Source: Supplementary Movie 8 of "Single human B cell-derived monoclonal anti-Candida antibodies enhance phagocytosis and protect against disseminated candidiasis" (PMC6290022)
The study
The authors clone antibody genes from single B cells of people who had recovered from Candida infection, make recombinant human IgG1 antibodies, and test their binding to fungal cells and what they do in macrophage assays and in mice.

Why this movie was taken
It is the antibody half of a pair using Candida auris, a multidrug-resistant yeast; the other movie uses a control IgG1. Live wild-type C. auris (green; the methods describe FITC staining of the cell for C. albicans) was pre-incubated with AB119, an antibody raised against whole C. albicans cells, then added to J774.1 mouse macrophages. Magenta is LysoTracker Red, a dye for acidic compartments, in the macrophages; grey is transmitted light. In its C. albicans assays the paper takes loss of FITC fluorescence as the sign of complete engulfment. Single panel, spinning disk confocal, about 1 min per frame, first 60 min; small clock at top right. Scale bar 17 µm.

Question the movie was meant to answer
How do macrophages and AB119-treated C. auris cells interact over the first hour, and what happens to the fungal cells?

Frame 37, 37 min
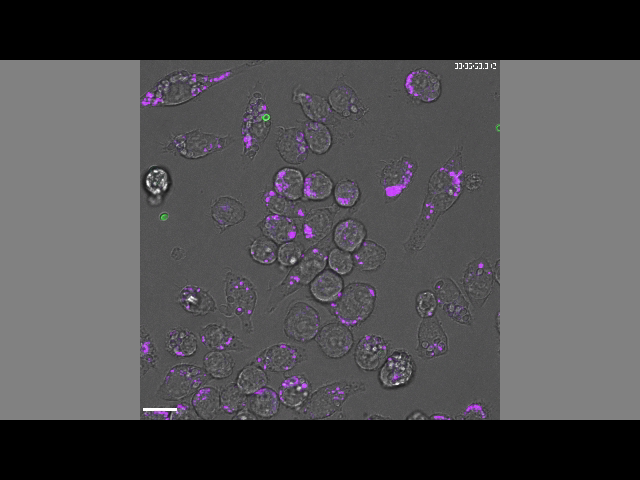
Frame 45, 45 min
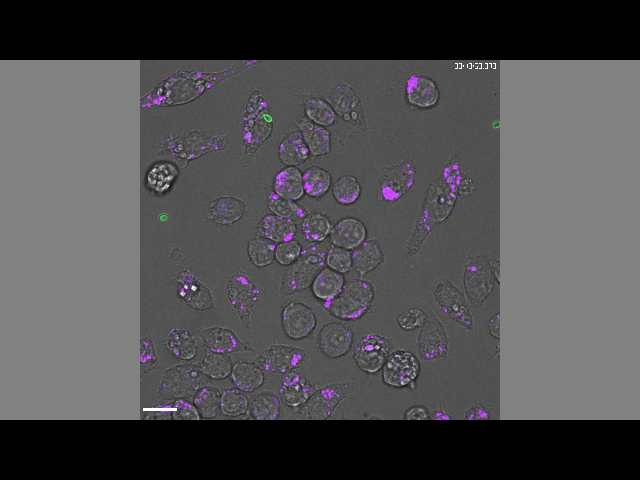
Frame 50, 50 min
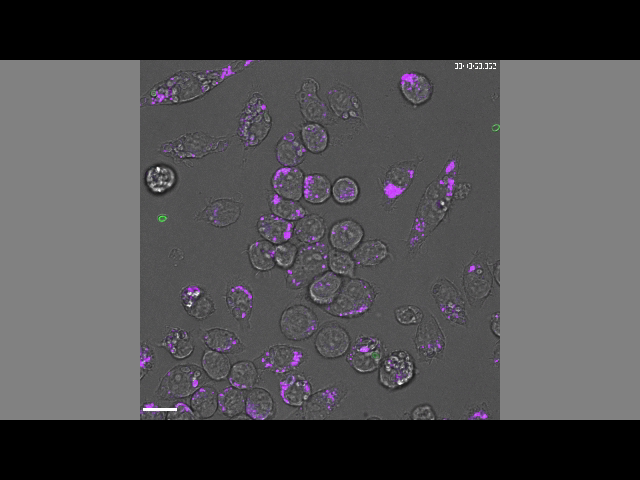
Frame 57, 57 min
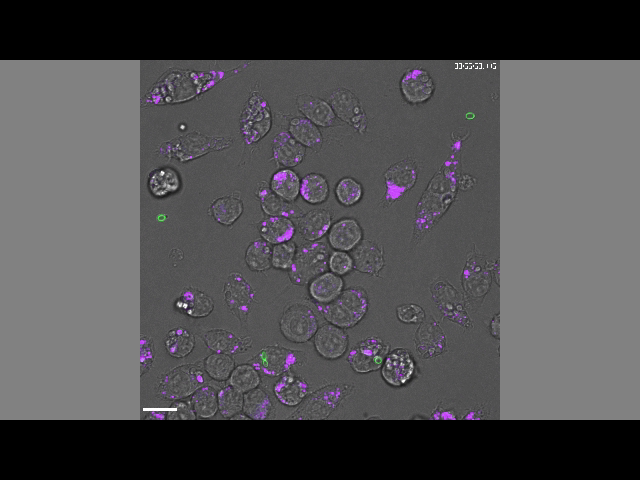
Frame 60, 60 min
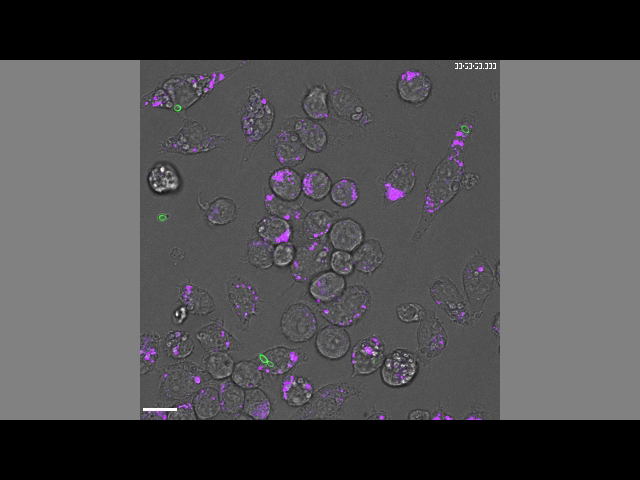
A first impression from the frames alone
Two late yeasts change from a FITC rim to a yeast-sized LysoTracker fill within about two minutes. Seen: a bright yeast on a macrophage at 47 min is replaced at the same site by a LysoTracker-filled oval by 49 min. The sequence repeats in another cell at 54-57 min. Most other cargo loses FITC but stays pale or gets only a thin LysoTracker rim. Known: fluorescein dims in acid, and LysoTracker accumulates in acidic space. Inference: these phagosomes acidify unusually fast, or the dye enters the yeast itself, either because it has become permeable or because its own vacuole is acidic. A fill rather than a rim would be a distinct state of the cargo and could mark damaged yeasts.

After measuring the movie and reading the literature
Acid dye fills some freshly swallowed Candida auris
In one movie, three yeast-sized bodies inside mouse macrophages (two of them traced from a green Candida auris yeast) became filled with an acid-seeking dye within about one to three minutes while other swallowed yeasts stayed pale; earlier Candida albicans work treats such filling as a sign of a leaky, dying fungus, but that was not tested here.

What is untested comes first. Whether the dye is inside the yeast, and whether that yeast is damaged, needs z-stacks and a fungal viability reporter; neither exists for this movie.

A macrophage acidifies a swallowed yeast's compartment. Acid dims fluorescein and traps LysoTracker, so loss of a green rim with gain of magenta is expected. The question is whether magenta surrounds the fungus or occupies it.

The first reader's sequence is in the pixels. Yeast A is a green ring at frame 47, a yeast-like outline with a small magenta core at 48, and a filled oval at 49 that lasts 12 of 12 frames. The best-filled disc at that site was 0.72 before and 0.86-0.97 after. Yeast B goes from ring (54-55) through a mixed body (56) to fill (57-58), but fades by 60 and shares its cell with lysosome clusters. A third, already pale body fills between frames 43 and 44 and stays filled for 17 of 17 frames, though its green stage was not traced.

Of four single yeasts whose FITC loss I could follow to an outcome, two filled (A, B) and two stayed pale; two more were still green at the end, and early clusters paled without filling to frame 27. Green yeasts show no magenta core in 272 detections, which are repeated views of fewer cells and selected for green.

I favour dye entry into a yeast that has lost its barrier, at about 50% for A. A tight acidic phagosome with an unresolved rim is next (about 30%); the bright core argues against it only weakly, because blur gives the same contrast. Overlying lysosomes are plausible for B: compact magenta sites are common. Other points against damage are the speed, the rim-type FITC, B's fading, and the paper's finding that C. albicans killing was unchanged by antibody. The only repeat is an FITC-saturated C. albicans doublet in Movie 4, where bleed-through is possible; three Movie 9 sites showed none. No antibody effect can be claimed.

The source paper does not report this in the passages read, and Fig. 9 stops at 30 min. The phenomenon is known: C. albicans becomes permeable to LysoTracker as it dies (PMC11482207), dye penetrates killed C. albicans (PMC4324242), and acidification near 2 min is ordinary (PMC9589029). What remains new is the species, in two traced yeasts: a modest, probable new case of a known marker.

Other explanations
1. Strong, rapid acidification of a tight phagosome round an intact yeast, the rim unresolved at about 2-px blocks: about 30%. For: FITC loss and magenta gain coincide in A and B; rapid gain is ordinary (median 2 min, live C. albicans). Against: core brighter than disc mean in A (104-151 against 68-96), but that contrast would also arise from blur or any compact blob, so it is weak; thin rims are visible round other pale yeasts.
2. Lysosome cluster or macropinosome over or beside the yeast, or yeast leaving the plane: about 15% for A, 30% for B. For: compact magenta is common; A's oval lies 5-9 px from the ring. Against: in A, frame 48 shows a yeast-like outline with dye starting in its core, and size and shape then hold for 12 frames.
3. Dye in a living yeast's own acidic vacuole: about 5%. Against: no magenta core in 272 green-yeast detections. Caution: these are repeated detections of far fewer yeasts, chosen for being green, and bright green or display thresholds could mask weak magenta.
4. Frame or display artefact: under 3%. No repeated frames (frame differences 3.8-4.7).

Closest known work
Nearest: PMC11482207 (opened, passages). Live C. albicans in macrophages first shows a LysoTracker halo, then becomes permeable to the dye, with DIC change and GFP loss; used as a death proxy, while a neighbouring fungus stays unpermeabilised. Same: an internal fungus switching to filled beside unfilled cargo. Differs: hyphae, around 60 min, viability reporter present.
PMC4324242 (opened, passages). J774.1 and thioglycollate macrophages, 1 µM LysoTracker Red, 1-min frames; phagosomes with killed C. albicans gain dye faster and it 'penetrated the fungal particle'. Differs: killed cells, no AB119.
PMC9589029 (opened, passages). Median 2 min from engulfment to acidification for live C. albicans and S. cerevisiae; no keyword hit for 'auris' or 'permeabil'.
PMC4006850 (abstract only). Viable C. glabrata in non-acidified phagosomes, heat-killed in acidified ones.
Left as new: only the species (AB119-coated C. auris) and the short interval from FITC loss, in 2 traced yeasts. Searches in open titles and abstracts gave no direct C. auris report.

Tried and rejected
Automatic counting of compact magenta discs to get a fill rate: rejected, as lysosome clusters dominate (13-33 sites per sampled frame in Movie 8, 12-29 in Movie 9; 29-48 with a looser version). Three Movie 9 sites: no converting yeast. Persistent magenta spot in macrophage C (263,106), present since about frame 18: smaller, unconnected to its yeast. Magenta at frames 29-31 near (476,177): beside the pale yeast, not in it. Antibody effect: untestable with one C. auris movie per condition. 'Late' as a special feature: not supported, since single yeasts in early clusters could not be tracked. 'Unusually fast acidification': not supported, since about 2 min is ordinary.

